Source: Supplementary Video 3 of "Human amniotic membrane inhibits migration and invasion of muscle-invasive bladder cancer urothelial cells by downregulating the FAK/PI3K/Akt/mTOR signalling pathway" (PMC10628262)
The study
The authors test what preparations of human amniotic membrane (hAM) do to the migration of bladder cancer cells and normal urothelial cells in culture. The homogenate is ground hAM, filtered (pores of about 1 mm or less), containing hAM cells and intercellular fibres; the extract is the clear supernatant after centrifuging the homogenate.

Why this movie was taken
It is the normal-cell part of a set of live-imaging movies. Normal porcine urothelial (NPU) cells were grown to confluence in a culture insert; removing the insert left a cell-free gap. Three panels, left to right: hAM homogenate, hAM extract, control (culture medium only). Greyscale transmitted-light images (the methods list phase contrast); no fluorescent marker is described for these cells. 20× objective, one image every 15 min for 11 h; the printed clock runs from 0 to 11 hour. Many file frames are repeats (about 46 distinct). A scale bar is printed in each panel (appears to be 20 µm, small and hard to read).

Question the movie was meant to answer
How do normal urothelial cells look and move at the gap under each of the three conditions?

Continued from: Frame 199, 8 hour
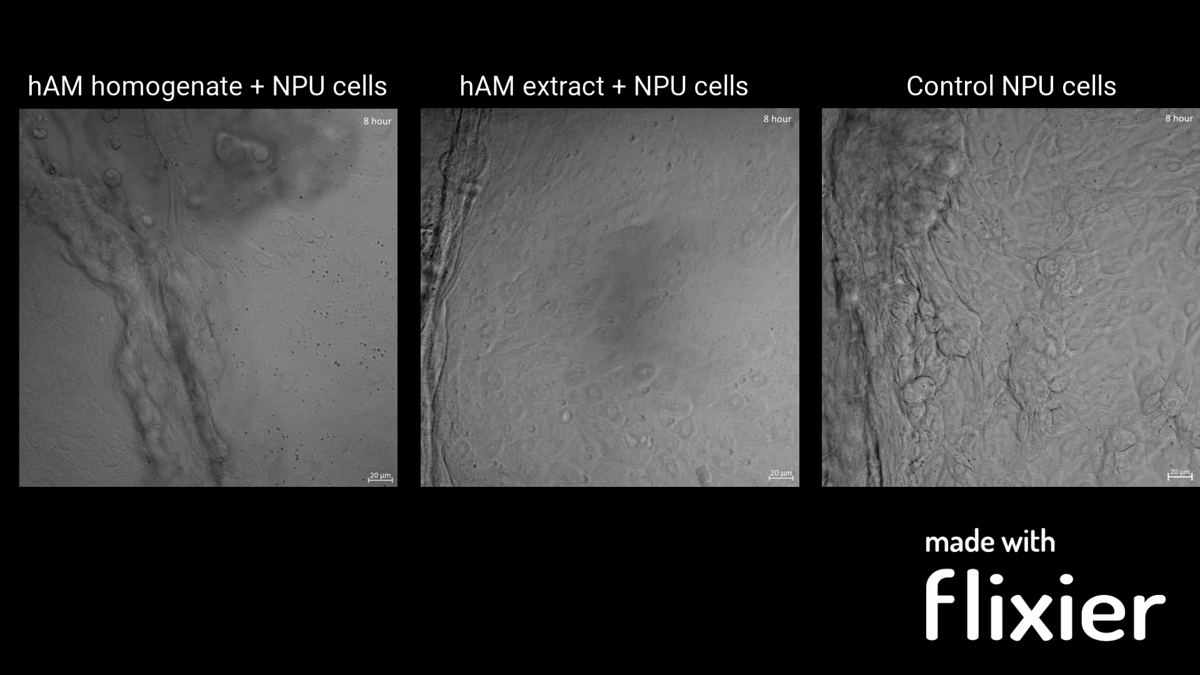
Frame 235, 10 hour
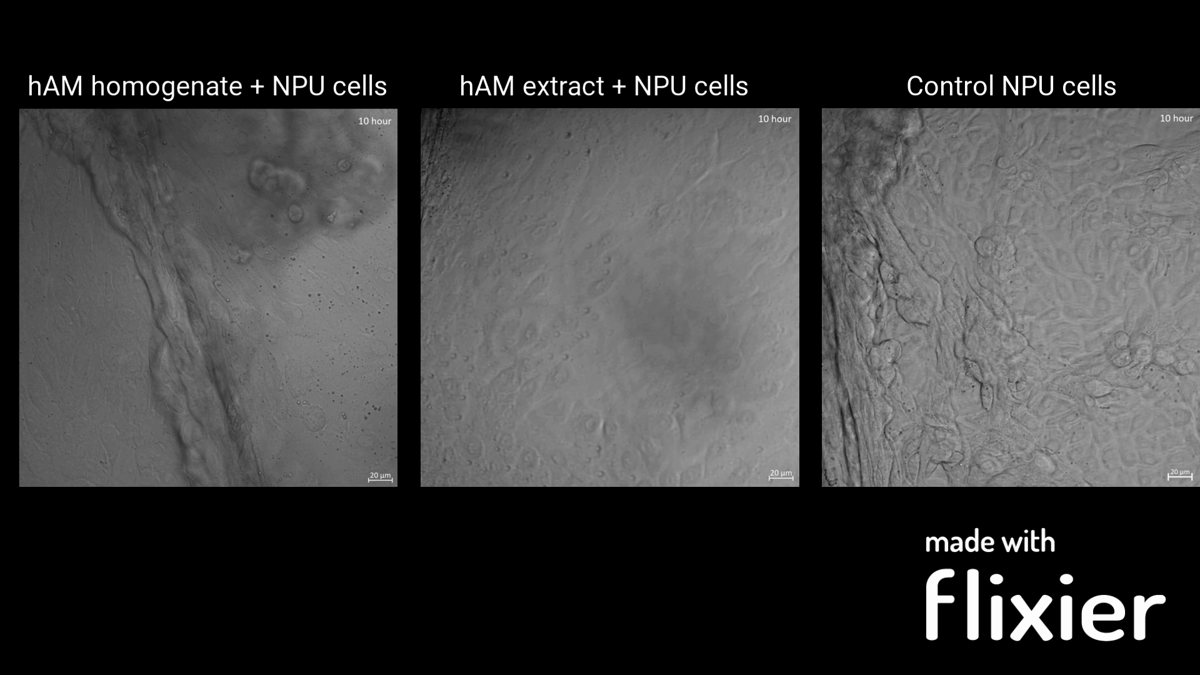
All three urothelial sheets keep moving after closure, so loss of the free edge has not yet brought them to rest. In control, rounded clusters well behind the seam move about 45-55 µm toward it, those nearer about 30 µm, and the strands at the seam about 15 µm or less. This gradient argues against field drift and suggests followers are packing against a resisting seam, probably still generating traction and transmitting it through junctions. The clusters also travel some 20-40 µm along the seam, so they slide past it as well as pack. Many followers now look more polygonal than elongated, perhaps as packing rises, though focus may contribute.

In extract, the seam travels steadily almost out of view, away from the original sheet, leaving flat, continuous cells behind; that sheet still seems to prevail.

Under homogenate, the pocket left at the upper end closes by about 9 h, its rounded cells moving ahead of the closing point and out of view, so this gap too seals zipper-like. The double ridge moves about 30 µm into the original sheet and narrows at its upper end, perhaps under tension along it. Specks about 150 µm behind it move up to 15 µm the other way at mid-height, so field drift is not the cause. The ridges have not merged lower down.

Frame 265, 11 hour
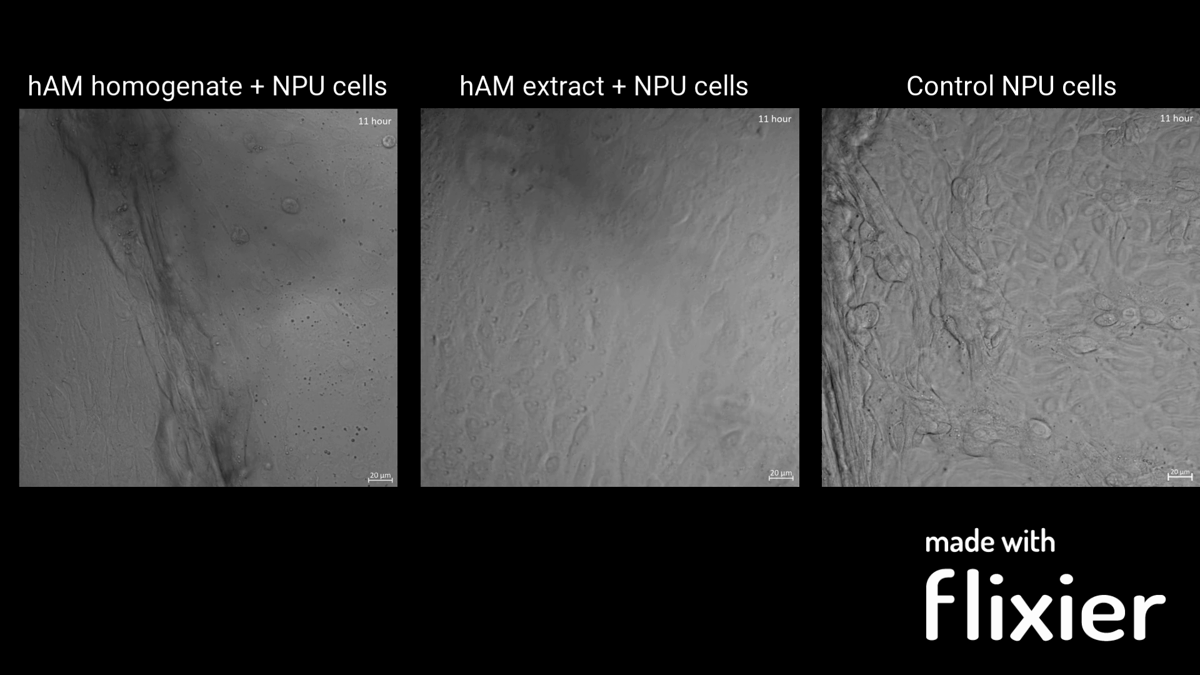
The urothelial sheets stay mobile to the end of the recording, but they now reorganise rather than close space. In control, the rounded clusters and strands move mainly along the seam, roughly 25-30 µm far from it and 30-50 µm nearer. Field drift may contribute, but the uneven shift suggests shear between joined tissues and weakens my simpler picture of followers packing straight into a fixed seam. The polygonal, closely apposed followers remain continuous.

Under homogenate, the push across the seam has ended and the ridges slide along their own length, by 50-60 µm in the middle and lower parts and less at the upper end. Specks far back in the original sheet move only about 10-20 µm in that direction, so the tissues shear past each other. As the tilted ridges slide, their lower end shifts about 20 µm back toward the opposing side. The ridges converge midway into a cord but stay separate below, so remodelling is partial; long cells beside the seam lie along it, perhaps aligned by the same shear or tension.

In extract, surface specks far from the departed seam travel about 40-50 µm toward it, those nearer turn along the elongated cells, and elongated cells replace rounder ones in view. The blurred bodies crossing this panel are suspended.

All three conditions close, but unequal starting edges and one field each prevent ranking the treatments.

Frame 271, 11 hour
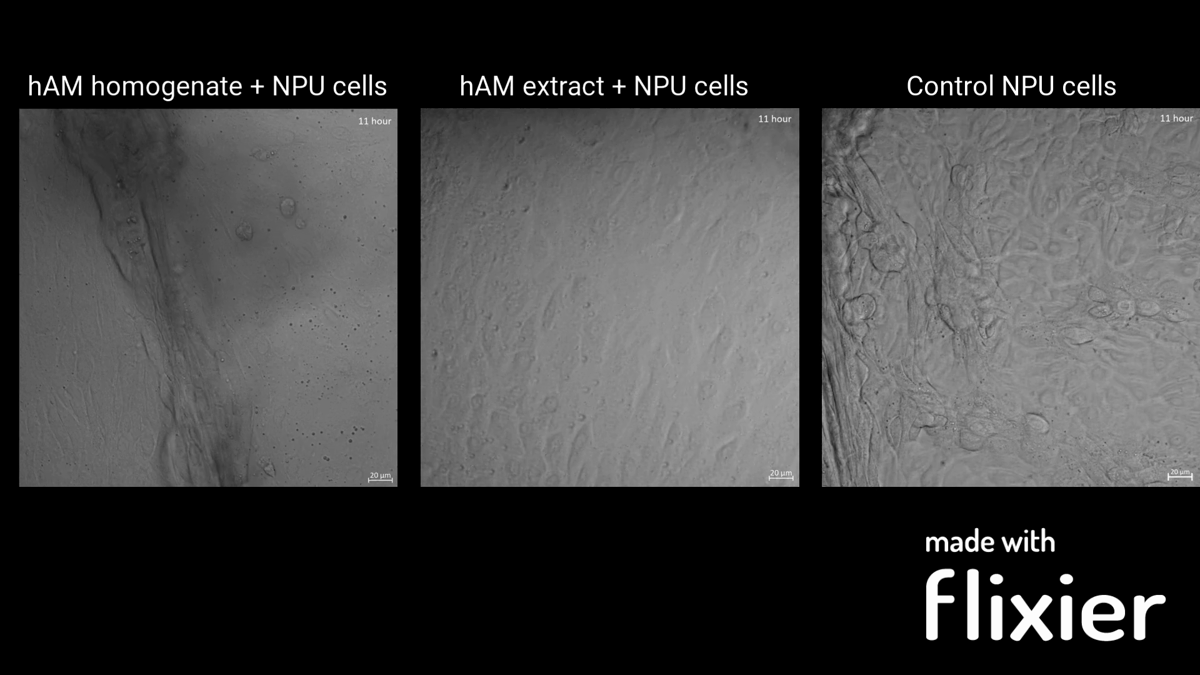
By the end of the recording the urothelial sheets are joined but not at rest. Their cells slide past one another instead of covering new ground.

Extract shows this best: cells and surface specks on one side of the field travel roughly 10-20 µm along the general direction of the elongated cells, while those on the other side move only about 0-7 µm that way. Uniform field drift cannot produce that difference, so the tissue is probably shearing internally as cells in a continuous sheet rearrange without opening gaps. The blurred shadow has cleared, consistent with suspended material.

In control, nearly the whole field shifts along the seam by about 5-10 µm, near and far alike. The earlier shear is not evident in this short step, and so even a shift could be field drift. The group of rounded cells among the flat followers is the same group seen before, carried along and slightly flattened, so no division is involved.

Under homogenate, the seam moves only a few micrometres across but slides another 10-13 µm along its length, while specks far back in the original sheet barely move. The crosswise push may be nearing balance, but the shear continues. The seam remains a thick ridge, and junction maturation remains unresolved.

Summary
Normal urothelial cells cover a gap as joined sheets: edge cells advance while followers spread and remain continuous. Other epithelia do this through protrusions, integrin traction and junctional force transmission, none of which is labelled here. The margins barely moved at first and began advancing by 2 h. Extract peaked at about 60 µm/h near 5 h, while control climbed steadily to about 50 µm/h by 6-7 h. By about 7 h the original fronts had travelled roughly 140-235 µm in extract and control and 115-185 µm under homogenate. Extract and control moved as broad bands of drawn-out border cells with flatter tissue behind; the homogenate front formed a wedge, then a thin lobe. Opposing tissue, probably the other side of the gap, met the sheet in extract near 7 h and in control and homogenate near 8 h, with control and homogenate closing zipper-like. Contact slowed the borders but did not stop the followers. The extract seam left the field away from the original sheet; the homogenate seam was pushed into it until about 10 h, then slid along its own length; control cells moved along theirs. At 11 h cells were still sliding, and junction rebuilding was unresolved.

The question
The movie answers partly. It shows clearly that normal urothelial cells migrate as cohesive sheets in all three conditions and that free edges disappear from view by about 8 h in extract and control and about 9 h under homogenate, so amniotic factors are neither required for closure nor able to block it here. This fits earlier work in which homogenate did not detach these cells (PMC8267883). Appearance differs: smooth dense band in extract, thick rough band in control, thin uneven front under homogenate. Extract led at 4 h and met opposing tissue first, but control matched its speed by 7 h. Different starting edges, unknown gap widths and one field each prevent attributing these differences to treatment.

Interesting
First, border cells in extract and control lie along the margin rather than pointing into the gap. They may form a supracellular actomyosin cable, or keep a shape imposed by the insert. The alignment is clear; its cause is uncertain. Staining F-actin and phospho-myosin, and cutting the edge by laser to measure recoil, would test this.

Second, seams move after contact, in different directions under homogenate and extract, and the homogenate seam later slides along itself at nearly 50 µm/h. In MDCK sheets, boundaries between identical tissues move down cell-density gradients, partly through myosin (PMC9276766); unequal density or traction could act here. I am fairly confident the motion is real, since tissue far behind the homogenate seam moves differently from the seam itself. Cell counts on both sides, traction force microscopy and differently labelled sheets would test the cause.

Third, a granular cluster stays with the homogenate front, and loose cells keep pace with the control margin. They could be adherent, tethered or simply pushed. Co-travel is visible; adhesion is a guess, and the cluster's later slide along the edge weakens any leader role. Labelling amniotic cells, gentle washing and E-cadherin or integrin blocking would separate these.

